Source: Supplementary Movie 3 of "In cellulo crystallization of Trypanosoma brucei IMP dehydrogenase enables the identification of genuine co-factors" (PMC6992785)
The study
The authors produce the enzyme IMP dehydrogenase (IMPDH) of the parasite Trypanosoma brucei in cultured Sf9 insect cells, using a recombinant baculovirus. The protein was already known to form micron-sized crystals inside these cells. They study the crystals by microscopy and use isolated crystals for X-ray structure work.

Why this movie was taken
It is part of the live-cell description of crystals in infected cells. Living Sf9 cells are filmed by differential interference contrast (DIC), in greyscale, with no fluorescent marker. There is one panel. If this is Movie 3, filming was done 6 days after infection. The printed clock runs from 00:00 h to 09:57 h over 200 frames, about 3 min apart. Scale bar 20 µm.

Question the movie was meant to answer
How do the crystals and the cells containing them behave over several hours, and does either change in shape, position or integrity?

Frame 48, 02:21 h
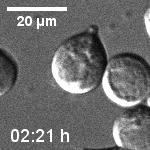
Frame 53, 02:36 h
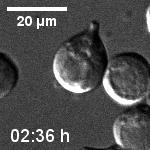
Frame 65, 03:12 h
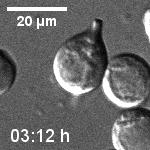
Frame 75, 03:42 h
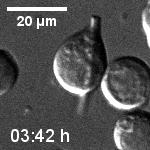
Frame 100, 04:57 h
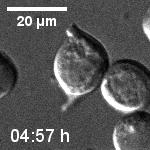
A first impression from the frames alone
The rod fails in one step with its apex toward the nearer surface and both ends thrown the other way, as in eccentric or three-point bending. Frames: until 04:15 the rod is nearly straight and lies off-centre, closer to the flank that touches the neighbour. By the next interval (Note 9) it is bent by tens of degrees, and at 04:30 both tips are displaced away from that flank. Established: a slender brittle rod under off-axis compression bends away from the side carrying most of the tension. Inference: the larger body of cell surface on the far side pulls both ends that way, while the near flank and perhaps the neighbour contact act as a fulcrum. The notes ask why the rod broke there but do not use its eccentric position. If this is right, the host cell, and not only a degraded zone in the crystal, sets the place and direction of fracture.

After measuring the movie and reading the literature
Off-centre crystal snaps toward nearest cell surface
A long protein crystal lying off-centre in a living insect cell snapped between two frames; in this and the one other break filmed (2 of 2, the second only slightly off-centre) the broken corner faced the nearer cell surface, which fits simple geometry and does not show that the cell chose the breaking point.

Insect cells making this parasite enzyme grow protein rods longer than themselves, and the cell surface is drawn out over both ends. Does the off-centre position of one rod explain how it broke? The decisive tests (softening the cortex, faster filming, z-stacks, many breaking rods) cannot be run on these files, so cause and mechanism stay untested.

The event is real. The rod's traced edge has a bow of 3.7 +/- 0.6 px in sampled frames 70-86, jumps to 15.4 px at frame 87 and reaches about 23 px by frames 90-94. Roughly 59% of the opening falls in one 3-min interval and the rest follows over about 12 min: a snap, then rapid folding. The rod lay about 4.5 um from the flank beside the neighbour and 13 um from the far side. Both ends swung to the far side; the near flank moved at most 2 px and the neighbour not beyond noise. No splice, drift or focus jump explains it.

The interpretation is only partly supported. In 2 of 2 breaks filmed, here and in MOESM4 (frames 112-114), the apex faces the nearer surface, but the second rod is only slightly off-centre (74 vs about 100 px) and chance gives 2 of 2 one time in four. Geometry alone predicts it: halves longer than the space available, pulled inward, must fold this way. A bend of about 9 degrees existed beforehand, partly an edge effect, and did not rise beyond its scatter; spike angles did rise over frames 80-86 but had been similar earlier.

For the place of fracture the evidence is mostly against the reader. The MOESM4 break is at a narrowing, about 11 um from the visible neighbour contact. Two of two other off-centre rods did not break spontaneously while filmed. Assumed tensions give bending stresses of only 4-45 kPa, although about 30 times the axial stress, so a weak place is likely. Here the apex is near the contact, but that is also mid-cell.

The source paper shows this cell in Supplementary Fig. 1b, 35 um before and 15 plus 22 um after, and links it to Supplementary Movie 2, so the numbers of this file and MOESM4 are probably swapped. The Movie 2 caption already blames membrane tension. Direction, offset and contact are not discussed in what was examined. The nearest relative opened is macrophages folding fungal hyphae, often at fragile septa (PMC8053999).

Verdict: the break and its general cause are in the paper. What is left is the apex direction, seen in 2 of 2 breaks and close to geometric necessity.

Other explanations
1. Off-axis bending load before failure set the direction: 0.2. For: small bend in the same direction beforehand; 30-fold bending/axial ratio on assumed constants. Against: no clear build-up of bow; 41% of the opening comes after the first interval.
2. Offset or neighbour contact set the breaking site: 0.1. For: apex within a few px of the contact. Against: neighbour not displaced beyond noise; in MOESM4 the break is about 11 um from the visible right-hand contact (by eye); the apex is also mid-cell; 2 of 2 other off-centre rods did not break.
3. Two separate crystals that pivot: within other, about 0.07. For: spikes appear at different times and differ slightly in direction. Against: continuous edge through the cell, lengths add up, though two abutting crystals would add up too.
4. Rolling or focus change: 0.03. The bow changes by 20 SD while cell edges move <= 2 px. A z component of the motion is not excluded, so angles are projections.
A weak or degraded zone is part of the best explanation. It is visible as a narrowing in MOESM4, but no narrowing can be resolved in the main movie at 0.33 um per px.

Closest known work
Nearest: PMC6992785 (source, opened): same event and same stated cause, membrane tension; it leaves out direction, offset and time course. Nearest outside it: PMC8053999 (opened): macrophages fold and sometimes break long fungal hyphae, often at septa, a known point of fragility, with actomyosin force. Same: cell force plus weak point on a rod. Different: an engulfed hypha with actin rings, not a growing crystal; no off-centre test in the passages read. PMC10581180 (not opened, abstract): hyphal folding during phagosome expansion. PMC12709404 (opened): simulated vesicles with internal filaments, no fracture in passages read. PMC10894269, PMC8256716 (opened): in-cell crystals, no breakage mechanics in passages found. PMC10188365 (opened): intracellular protein chains with varying curvature, no fracture found. Schoenherr 2015, cited in PMC8256716, was not located and not read. Left as new: only the apex direction relative to the nearer surface (2 of 2 breaks) and the time course of opening (1 movie).

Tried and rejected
Automatic tip tracking by thresholding failed in several frames when the label merged with text or missed the cell (65, 68, 72, 75, 93, 96, 97, 105), so the edge trace is the main measure. A progressive bend over frames 80-86 from spike angles was not accepted: the bow did not clearly rise and similar angles occurred at 74-77. First edge-trace script crashed. Neighbour-push test found nothing; its noise is about 0.5 px in y, so a smaller push would be missed. The upper/lower edge finder in MOESM4 gave a wrong lower edge at one of four positions. MOESM3 rod looks kinked or bowed toward its near flank late on, possibly overlapping crystals; not measured. MOESM6 rod looks straight and off-centre until hypotonic treatment; after lysis it looks disrupted; by eye only, not counted as a break. Searches for protein-crystal strength gave nothing usable, so mechanical constants are assumptions.

